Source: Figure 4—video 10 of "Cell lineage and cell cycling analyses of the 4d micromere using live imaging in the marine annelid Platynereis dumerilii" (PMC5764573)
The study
The authors film living Platynereis embryos and larvae by confocal microscopy and trace by hand, cell by cell, the descendants of one early embryonic cell, 4d, whose two daughters are ML (left) and MR (right).

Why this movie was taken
It is one of a series made from a single embryo (Sample A), each highlighting a different sub-lineage of ML. At the four-cell stage the D quadrant was injected with mRNAs for HistoneH2A-mCherry (nuclei), mVenus-Cdt1(aa1-147) (nuclear cell cycle reporter) and EGFP-caax (membranes); all signals are shown in grey, and uninjected parts stay dark. Coloured spots are tracking marks placed in nuclei in Imaris: blue, ML lineage; yellow, the 7ml sub-lineage (7ml is a daughter from the seventh division in the ML series); orange, MR lineage, only partly traced; pink, putative primordial germ cells. Single panel, 3D projection, posterior view. Stacks every 10 min for about 12 h from 8 h post-fertilization, warmer than the usual 18°C; clock in h:min:s. Scale bar 20 µm.

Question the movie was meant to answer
How do the descendants of 7ml divide, and where do they lie over time relative to the other traced cells?

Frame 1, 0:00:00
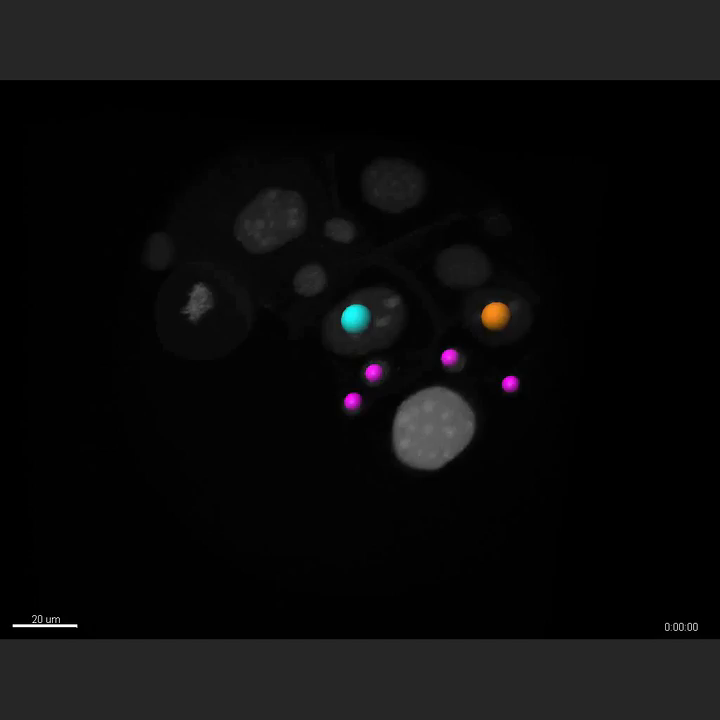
This is a spirally cleaving *Platynereis* embryo about 8 hours old, seen from the posterior, with only D-quadrant descendants labelled. From earlier lineage work, 4d, the mesoblast, splits into the left and right stem-like cells ML and MR. Each buds off smaller daughters in unequal divisions: the earliest are putative primordial germ cells, and later ones contribute largely to the trunk mesodermal bands. The experiment follows 7ml, a later ML daughter, to learn how its progeny divide and where they settle.

That clone does not yet exist: no 7ml mark is present, and the whole ML lineage apart from its germ-cell candidates is a single tracked cell. ML is in interphase, with an intact nucleus roughly 20–25 µm long, and MR is its counterpart across the midline. Four putative germ cells already lie beside them, two near each, probably the first two daughters per side. Their tiny nuclei show how unequal those divisions were.

The large, bright nucleus nearby probably belongs to the yolky 4D macromere. An untracked cell on the left is in mitosis, its chromosomes condensed, while its neighbours keep interphase nuclei, so divisions across the quadrant are not synchronous. With histone and Cdt1 both shown in grey, brightness alone cannot give cell cycle phase.

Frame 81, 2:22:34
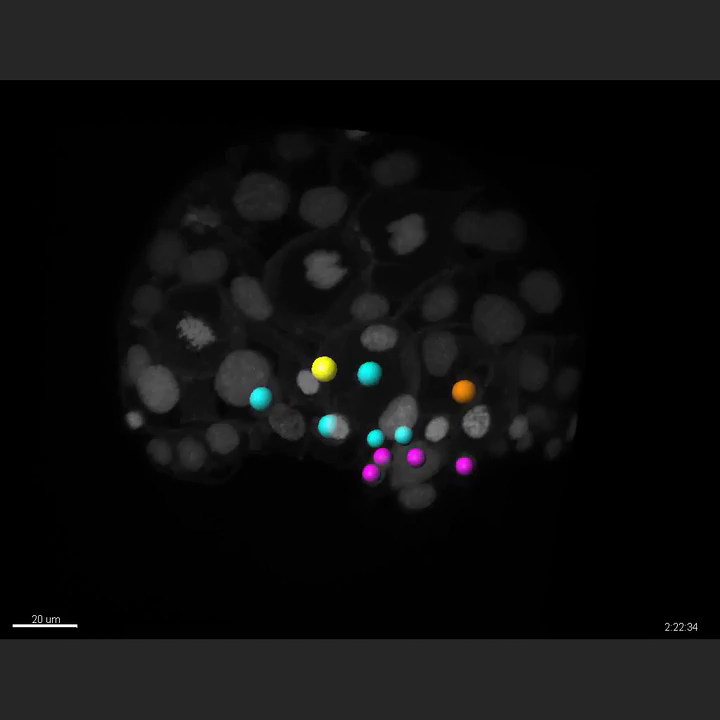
ML has been cycling fast as a stem-like cell and has just produced 7ml, the founder of the clone being followed. Five daughters now accompany ML, up from none, so it has divided about every half hour. Counting the two left germ cell candidates as 1ml and 2ml makes this newest cell the seventh, which supports my earlier guess about their origin.

The daughters stay roughly in birth order. The first two of the five (3ml and 4ml) lie beside the germ cell candidates near the midline, 5ml and 6ml lie toward the left flank, and 7ml still touches or nearly touches ML. None of these daughters has visibly divided, so the repeated divisions are ML's own. Laying cells down laterally is probably how the left mesodermal band begins.

The germ cell candidates have drawn together, their spread falling from about 50 to 30 µm in projection. The presumed 4D nucleus condensed its chromosomes and was then replaced by smaller nuclei, so it probably divided. Untracked neighbours, probably largely ectodermal, have multiplied, with several still in mitosis.

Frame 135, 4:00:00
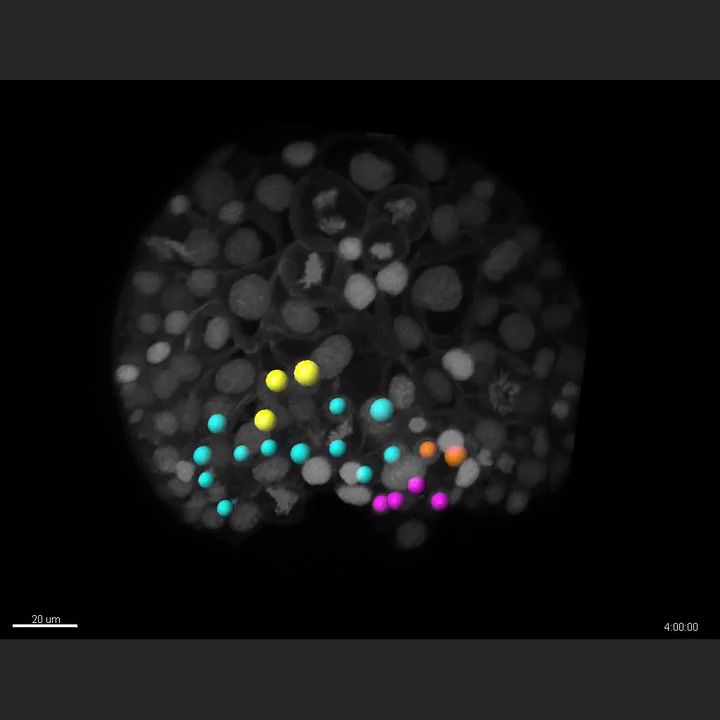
The clone of 7ml has begun to grow by division. 7ml divides between 3:02 and 3:13 and one daughter divides again by about 3:53, giving three cells about 40 minutes apart. One stays larger than its two sisters, so the divisions look unequal, perhaps echoing ML's own. The three cells stay together on the flank side of ML's former place, away from the germ cells.

ML divides in the same interval, by 3:13, and MR's chromatin and marks suggest that it does too. The large cell that stays in ML's place is the daughter, 8ml; companion tracks of this embryo show that the remaining ML cell, now called 8ML, is the smaller one beside the germ cell candidates. 8ml condenses its chromosomes about 3:53 and has a small sister by 4:00.

Older cells divide as well: a flank cell (6ml) first, then a neighbour caught in mitosis about 2:55. Tracked ML-lineage cells outside the 7ml clone rise from five to twelve, forming a row from midline to left flank, the likely left mesodermal band. Growth now comes mostly from ML's daughters.

The four germ cell candidates remain undivided and tighten to about 20 µm. MR's second mark comes and goes before persisting.

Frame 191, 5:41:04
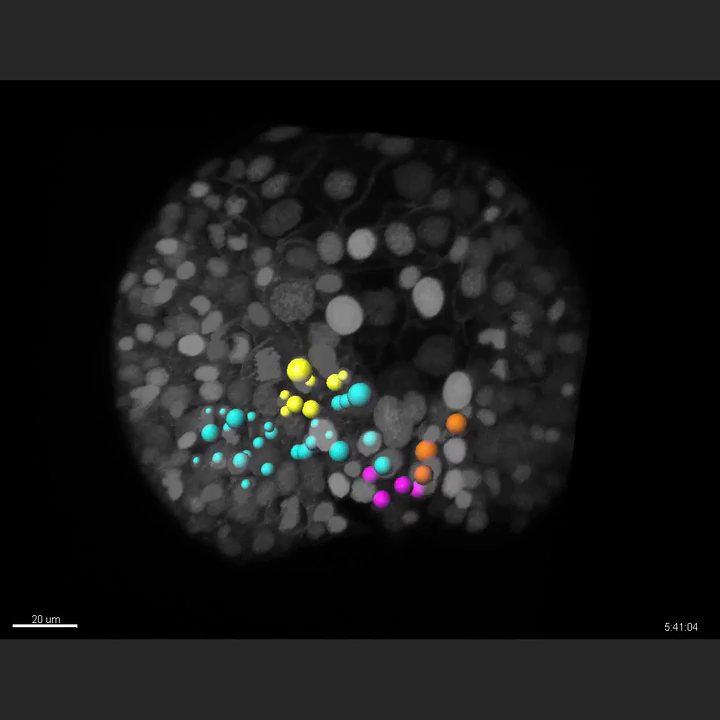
The 7ml clone keeps dividing without scattering. Its cells rise from three to four by 4:22, five by 4:50 and eight now, the last three added mostly after about 5:23. Several small cells sit against larger ones, so unequal divisions probably continue, if mark size follows nuclear size. The clone still spans only about 20 µm beside the large cell at ML's former place, medial to the flank group. It seems to be subdividing in place, with no sign yet of migration.

The rest of the ML lineage roughly doubles, from twelve to about 25 tracked cells, with one burst between 4:18 and 4:32. The lateral descendants form a crowded flank group, the others a looser medial one, so the band thickens chiefly by daughters dividing. The large medial cell is 8ml, which follows 7ml about 50 minutes behind: its chromatin is condensed about 4:32–4:40, two large cells replace it by 4:47, and its clone reaches about five by 5:23. 8ML, the small remnant of ML beside the germ cell candidates, stays single, so ML's fast budding has stopped.

The four germ cell candidates remain undivided, while untracked neighbours become smaller and denser.

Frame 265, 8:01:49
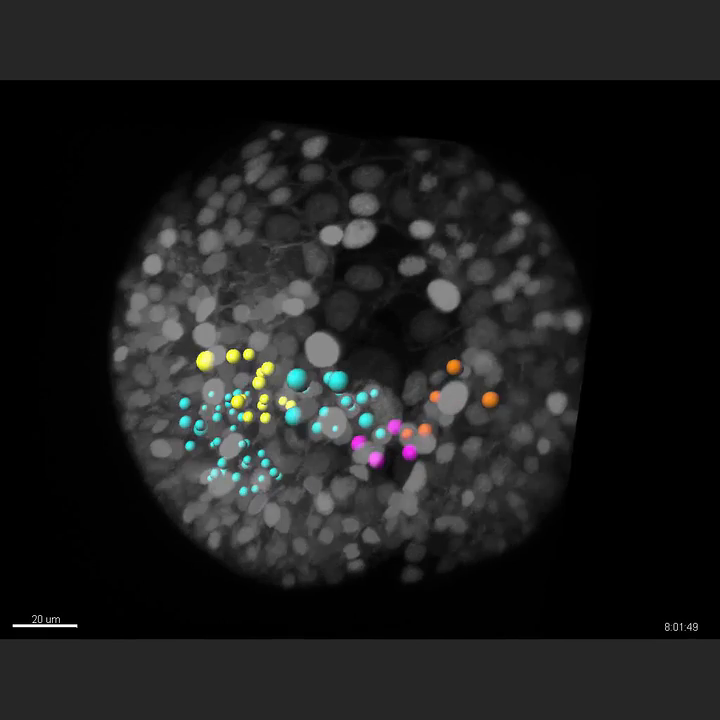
The 7ml clone now spreads as well as divides. Its cells rise from eight to about 10 by 7:18, then to about 14, with most additions after 7:18. Its largest cell shifts laterally by nearly 30 µm and leads the far edge, while smaller relatives trail back toward the medial cells. Since the clone has moved toward the older flank descendants and now adjoins or overlaps them in projection, my earlier "subdividing in place" no longer holds. Active migration, displacement by proliferating neighbours or tissue movements of gastrulation could each explain this; nearby untracked nuclei also shift, so some motion is shared.

The rest of the ML lineage goes from 25 to about 45 tracked cells, and its flank group loosely resolves into two clusters, the one nearer 7ml largely from 6ml. Medially, the 8ml clone reaches about 15 cells; by 7:40 it holds two similarly large cells side by side at ML's former place, suggesting a more equal division, if mark size follows nuclear size. Small descendants also line up between them and the germ cell candidates. 8ML divides about 6:40, its first division in some three and a half hours.

The four germ cell candidates remain undivided, so proliferation is lineage-specific. MR's marks reach five.

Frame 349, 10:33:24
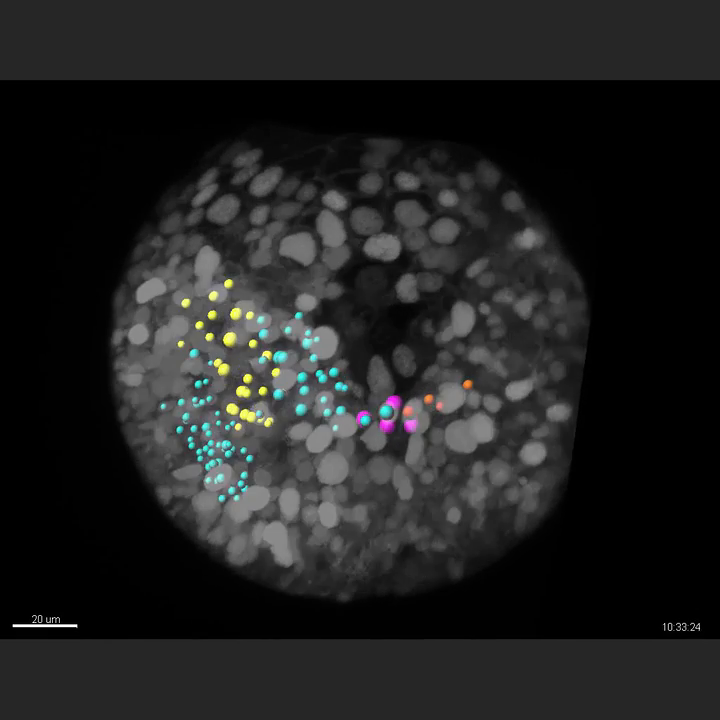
The 7ml clone is lengthening into a strip while roughly doubling, from about 14 to about 26 cells, so it is building a distinct part of the left mesodermal band. Its long axis grows from about 30 to 45 µm, mostly on the side away from the germ cell candidates. Small descendants pass the large cell, which itself probably divides about 9:10, when two similarly large cells replace one. The largest 7ml cell after that is thus probably its descendant. Division, cell rearrangement and shared tissue movement may all contribute to the lengthening.

The clone stays largely coherent between the crowded flank group, made of older daughters, and the newer medial cells, which are mainly 8ml descendants. That order matches birth order, as expected if ML laid down its daughters in sequence.

The large 8ml cells give way to smaller ones by about 9:42, and the medial group reaches about 25, so 8ml is being subdivided much as 7ml was, if mark size follows nuclear size. MR's larger marks are lost similarly.

The four germ cell candidates remain undivided within about 15 µm. The small ML descendants among them come from 8ML, which has only about three cells by now; they could be future neighbours, niche cells or slow-cycling founders.

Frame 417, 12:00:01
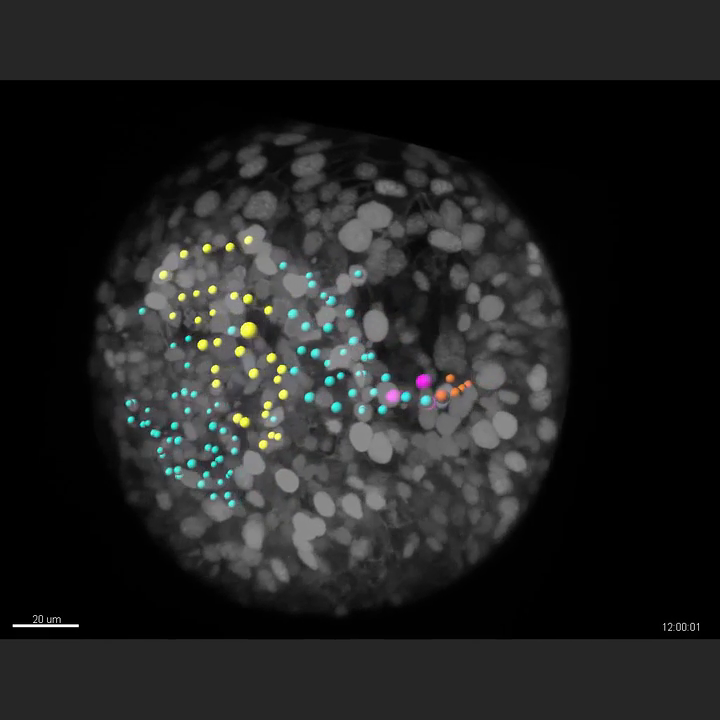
The 7ml clone is now spreading faster than it divides. Its cells rise from about 26 to 32, slower than the earlier doubling, while the strip lengthens from about 45 to 60 µm, mostly by 11:34. Its spacing loosens without obvious narrowing, so simple convergent extension is not evident; cell rearrangement, tissue stretching or migration could contribute. Because the clock stops at 12:00:01 while the view turns, the final apparent widening is not evidence of movement.

The clone still lies between the flank group and the medial ML descendants, which grow from about 25 to 30, with only a few other ML cells at its borders. One large 7ml cell persists within the strip, and I see no sign that it divides. From a single founder near 2:22, 7ml has thus built a largely coherent left block of probable mesoderm.

The germ cell candidates show no division, though some are partly hidden, and two small ML descendants stay among them.

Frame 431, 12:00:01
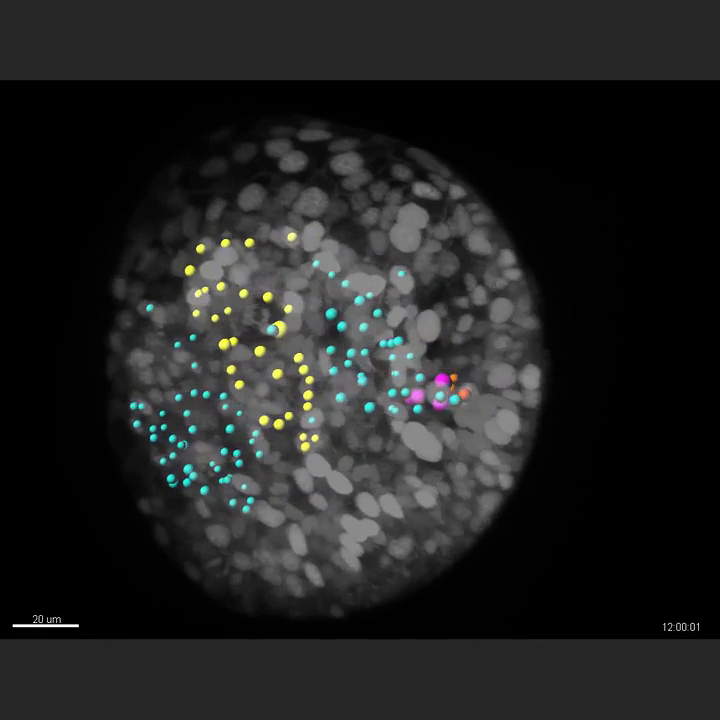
The embryo does nothing new here: the clock stays at 12:00:01 and the 7ml clone keeps its roughly 32 cells, so the apparent shifts come from turning the finished stack and are not migration. The turn does add depth to the anatomy. Superficial untracked nuclei sweep further across the view than nearby 7ml cells, which places the clone beneath them, as expected for mesoderm under probable ectoderm.

A clearer gap opens between the clone and the medial ML descendants, from about 4 to 9 µm near its middle, supporting a separate, coherent block. Mixing at its edges is harder to judge: one other ML cell now overlaps the large 7ml cell but probably lies at a different depth, closer to the viewer. The germ cell candidates and MR cells now overlap more in projection, so this is not renewed clustering.

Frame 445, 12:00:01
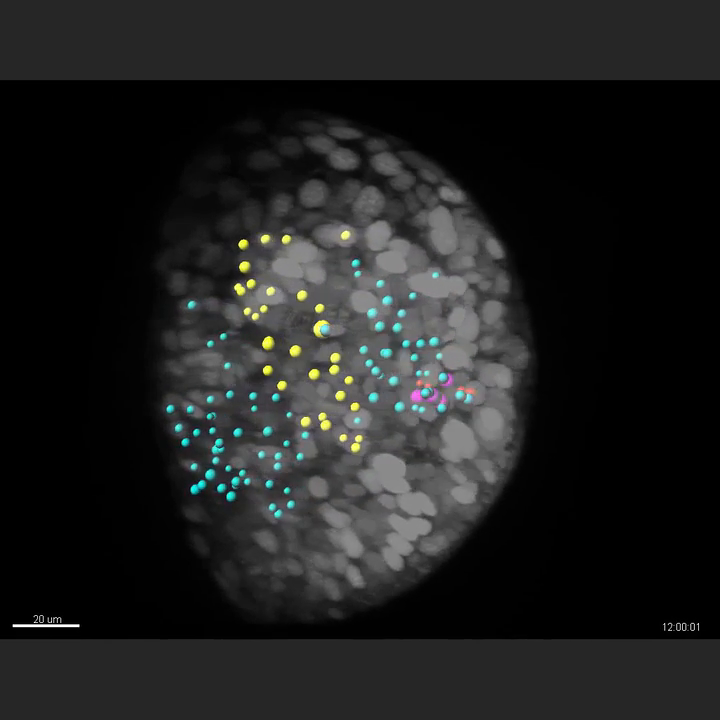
The embryo does not develop further here: the clock stays at 12:00:01 and no cell divides, so all motion comes from turning the finished stack, now close to a view from the embryo's left. This view spreads the band along the body axis: germ cell candidates nearest the posterior end, then the medial ML descendants, then the roughly 32-cell 7ml clone, with the flank group furthest forward. The left band is therefore ordered from posterior to anterior as well as across, with older daughters' descendants lying further forward. The 7ml clone keeps its gap of about 10 µm from the medial ML descendants, but its lower end abuts or overlaps the flank group in projection, so that border is less distinct.

The ML cell overlying the large 7ml cell slides from one side of it to the other. Its path through the turn puts it only about 6 µm from that cell, and about 18 µm from any other ML cell outside the clone. Companion tracks of this embryo show that it descends from 8ml, so one medial-clone cell really does sit within 7ml territory.

The four germ cell candidates barely shift while large untracked nuclei nearby move about 10 µm, as expected if the candidates lie inside, near the midline. Some MR cells now overlap them from across the midline, which is not contact or migration.

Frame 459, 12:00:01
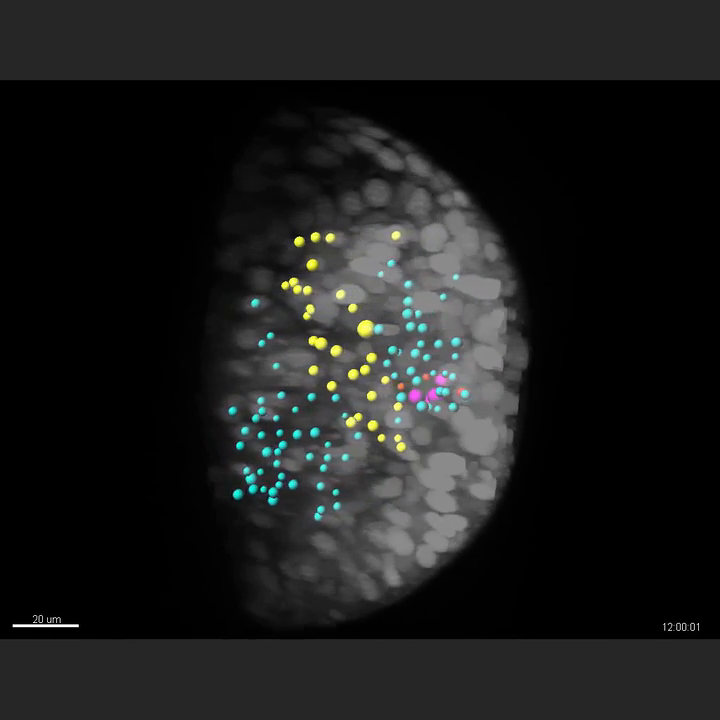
The embryo still does not develop here: the clock is fixed at 12:00:01, the 7ml clone keeps its roughly 32 cells, and all motion is the turning of the finished stack. The gap between the clone and the medial ML descendants narrows at its lower part from about 8 to 3 µm, so its width depends on the view. Because the line of sight is now largely from the embryo's left, shifts rank cells from flank to midline: the 7ml cells shift about 12–15 µm, medial cells 6–10 µm and germ cell candidates almost none. The 7ml clone is therefore the more lateral territory, and the germ cell candidates lie close to the midline.

The 8ml descendant that overlay the large 7ml cell now sits 3–4 µm clear of it in projection, still closer to it than to its own clone. Another ML cell at the clone's lower end moves with its 7ml neighbours, so it probably lies among them. The clone thus remains largely, not perfectly, coherent. MR cells shift oppositely, consistent with their lying on the far side of the midline.

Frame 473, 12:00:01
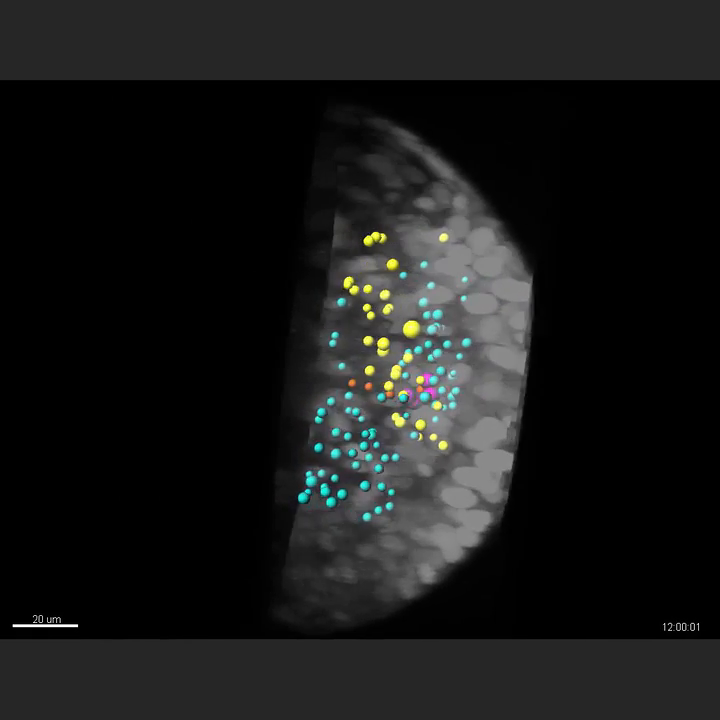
The embryo does not develop further: the clock holds at 12:00:01 and the stack turns edge-on, still seen from the embryo's left. Depth from the imaged posterior surface can now be read more directly. Crowded untracked nuclei, probably ectodermal, occupy the posterior side. The medial ML descendants and germ cell candidates lie inside them, most of the 7ml clone extends deeper, and most flank cells lie deepest. Since depth from the posterior surface is roughly distance toward the head, this again places older daughters' descendants further forward.

The 7ml clone remains a strip about 60 µm long, so the left band is layered in depth as well as from midline to flank. Some 7ml cells now cross the germ cell candidates in projection, as left-side cells passing in front of midline ones, not mixing. MR cells shift the opposite way by up to about 15 µm, emerging beyond the germ cell candidates, as expected for cells across the midline.

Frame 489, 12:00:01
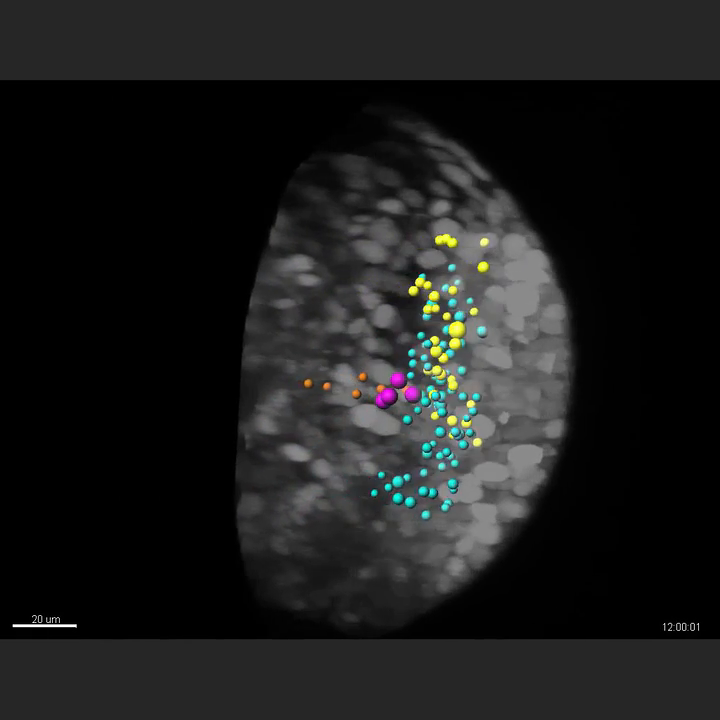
The embryo remains at its 12:00:01 endpoint, and turning it past the side view, apparently toward its deep side, shows the left-right layout. The left ML descendants now project into a band about 20–25 µm thick and 85 µm long, with the four germ cell candidates along its midline side and MR cells trailing up to about 25 µm beyond them. This supports my reading that 7ml cells crossing the germ cells were only passing in front.

Large untracked nuclei, probably ectodermal, also lie outside the band on its left flank, as expected for mesoderm beneath ectoderm. The 7ml clone keeps its roughly 60 µm length but overlaps the medial ML descendants, which the preceding view placed at a different depth, so this is not mixing.

No ML cell now clearly lies between the germ cell candidates; the small ones sit beside them, so my earlier "among them", and with it the niche suggestion, looks weaker.

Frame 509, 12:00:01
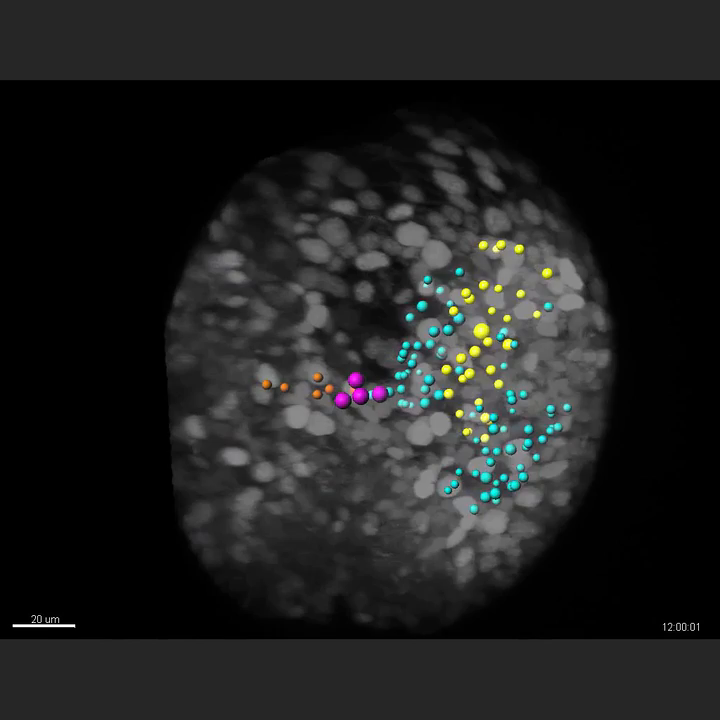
The embryo is still at its 12:00:01 endpoint, and the ML band broadens only because the finished stack keeps turning toward its deep side. From about 20–25 µm across, the band opens to about 50–55 µm and again shows three territories: medial ML descendants nearest the germ cell candidates, the 7ml clone in the middle, and the flank group beyond its lower end. MR cells now lie on the opposite side from the posterior view, as expected when the midline is seen from inside.

The 7ml cells overlapping medial cells in the last view now mostly separate from them, so that overlap was depth, not mixing. The clone remains a strip about 60 µm long, now about 30 µm wide. A few other ML cells still project among its cells, mainly at its flank and lower end, so its borders are coherent rather than sealed.

The four germ cell candidates remain compact. One small ML descendant again projects between two of them, so "beside" depends partly on view; close association remains likely, but a niche role is untested.

